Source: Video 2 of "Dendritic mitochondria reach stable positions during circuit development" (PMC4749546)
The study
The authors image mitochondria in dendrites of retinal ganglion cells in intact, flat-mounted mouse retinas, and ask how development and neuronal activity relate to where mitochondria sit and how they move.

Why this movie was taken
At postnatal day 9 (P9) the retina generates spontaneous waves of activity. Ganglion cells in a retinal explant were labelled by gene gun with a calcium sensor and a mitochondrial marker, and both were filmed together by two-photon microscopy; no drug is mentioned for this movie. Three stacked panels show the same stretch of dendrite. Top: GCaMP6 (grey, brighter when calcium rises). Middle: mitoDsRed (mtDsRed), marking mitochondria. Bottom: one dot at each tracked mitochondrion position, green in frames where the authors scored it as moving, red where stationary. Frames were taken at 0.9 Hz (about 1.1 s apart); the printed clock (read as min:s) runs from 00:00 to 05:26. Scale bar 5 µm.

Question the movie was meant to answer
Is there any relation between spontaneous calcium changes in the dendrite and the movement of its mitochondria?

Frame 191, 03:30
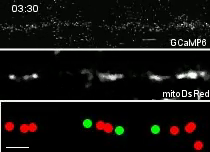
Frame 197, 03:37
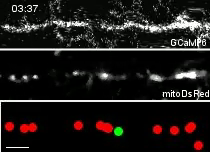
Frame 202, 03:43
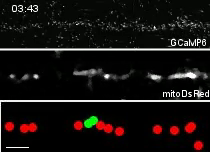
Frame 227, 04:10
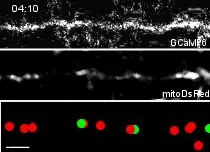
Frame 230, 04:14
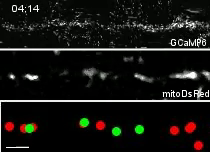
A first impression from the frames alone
Possible graded braking at the calcium peak, then a fast rebound as calcium falls. Seen, if the tracks are linked correctly: one traveller slows from about 1.5 to 0.7 µm/s at 03:00-03:02 and then reaches about 2 µm/s. Another slows from about 1.4 to 0.4 µm/s around 04:58 and then briefly reaches about 3 µm/s. Several smaller starts or accelerations also fall on the declining phase (00:26, 01:53, 02:48-02:49, 03:38-03:39). Established: calcium binding to Miro can reduce motor engagement in cultured neurons. Inference: calcium may tune speed without enforcing a stop, which moving/stationary scoring would miss. Crowding beside parked mitochondria explains the slowing equally well, and counterexamples exist: movers progressed through the rise at 02:46 and 04:10.

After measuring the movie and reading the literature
One mitochondrion lags beside a parked neighbour
In one of two highlighted cases a travelling mitochondrion, or one it swapped with, really does seem to linger about two seconds beside parked mitochondria during a calcium peak, but one recording cannot show that calcium caused it.

What cannot be tested comes first: no other movie opened pairs calcium with mitochondria (0 of 3), the traveller's identity is lost where it overlaps parked mitochondria, and calcium was not manipulated in this movie. Any causal claim is out of reach.

Waves of activity flood young ganglion-cell dendrites with calcium while mitochondria shuttle along them. The first reader saw two travellers slow at a calcium peak and sprint as calcium fell. Both patterns are in the authors' dots (2 of 2), and the calcium peaks are real (frames 164, 270). Both also occur exactly where the traveller is merged with parked mitochondria and its hand-placed dot is nearly hidden.

I therefore asked whether the dots invent the dip. For traveller B, speeds before, across and after the overlap are similar, 1.27, 1.49 and 1.22 µm/s, which suggested so. A sharper test says otherwise. Fitting B's own shape to the raw mitochondrial image puts it at positions close to the dots, about 3 µm behind constant motion at frames 271-272. Travellers injected at known positions were recovered well, and none of 500 simulated constant-speed cases looked like the data. So in B something really lingers about two frames and then catches up. For traveller A the same approach is too imprecise. The count is 1 of 2.

What lingers is less clear. After B arrives, the parked fluorescence is shifted towards the side it came from, as if the newcomer stayed and another mitochondrion left. Ordinary pausing is also common: the paper reports runs of about 4 s and pauses of about 9 s at this age. By one automatic rule, dip-and-rebound appears in 3 tracks near calcium and 5 at low calcium, though exposure near calcium is smaller and the same-direction count is 3 against 2.

Pooled data are ambiguous. With all dots, speed 2-5 frames after a peak exceeds speed at the peak by 0.40 µm/s (p about 0.01). In the strictest visible set without the two focal runs it is +0.07 (p about 0.3-0.4), with only 8 steps at peaks. Braking of 30% would usually be missed. Two counterexamples stand, and three of four secondary accelerations have visible dots. Crowding is not clearly supported either: visible movers near parked mitochondria at low calcium were not slower.

The paper found no change in speed (66 mitochondria) or motile fraction after transients; a cortical dendrite study agrees over longer windows. A dip of a few seconds is not plotted in either of those studies, as far as I read. I commit to chance coincidence of an ordinary pause or hand-over with a transient, and give calcium braking about 10%.

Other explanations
1) Hand-tracking error under occlusion (about 25%; mainly A). FOR: dots hidden, positions tracked manually, no net delay for B. AGAINST: for B the raw image follows the dots and rejects constant speed. This was my first reading and that test went against it. Remaining weakness: the template assumes fixed shape and a stable parked background, which moved.

2) Graded calcium braking and release (about 12%). FOR: B's lag; pooled rebound 0.40 µm/s with all dots (p about 0.01), 0.33 without the focal runs (p about 0.02); total displacement low at peaks (p about 0.07-0.10); Fig 4H has a shallow low at 1-2 s and is higher at 3-4 s, within SEM. AGAINST: strictest visible set +0.07 µm/s, p about 0.3-0.4, only 8 peak steps; A's fast step into the peak; two counterexamples; the paper's null in 66 mitochondria. Power: 50% braking detected in 80% of trials, 30% in 33%.

3) Unexplained remainder, such as brief focus or shape change of B (about 3%).

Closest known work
Nearest: PMC8423438 (opened, passages), developing cortical dendrites: single global calcium transients change neither motility nor speed of moving mitochondria (in vivo n=1029, p=0.07, 2 min windows). Same question and compartment; differs in tissue and much coarser time window. What is left as new is only a possible dip-and-rebound of a few seconds, seen here in 1 of 2 runs.

PMC4749546 (source, opened): null on motile fraction and mean speed.

PMC11652138 (opened, passages): mitochondrial movement is saltatory, with pauses and velocity changes; in synaptically connected axon segments 100 Hz trains halt mitochondria more than they slow them.

PMC2670979 (opened, passages): stimulation reversibly lowers the moving fraction for about 150 s; Miro1 level changes fraction, not speed.

PMC6579510 (abstract only): fast and slow motion states in zebrafish axons.

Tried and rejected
I first concluded that both dips were tracking artefacts because B shows no net delay (1.27 µm/s approach, 1.49 across, 1.22 exit) and window masses fit constant speed. A sharper template test with injected controls went against this for B, so I withdrew it. A first, background-naive version of that test gave similar positions but returned x about 119 in a frame without the traveller, so I repeated it with controls.

Also run: circular shifts and interval permutation, visibility thresholds, speed cut, removal of focal runs, five windows (p 0.007-0.043, dots >=20 px visible, focal runs included). The first rebound test gave 0/279 shifts, based on automatic links that contain errors; 0.011 with nearest-neighbour steps. None corrected for multiple testing. Green-dot count is flat around transients (p about 0.4-0.7). Raw frame-difference shows no dip but tracks dot motion poorly (r=0.23). In the power test the no-effect case was flagged in 0 of 60 trials.

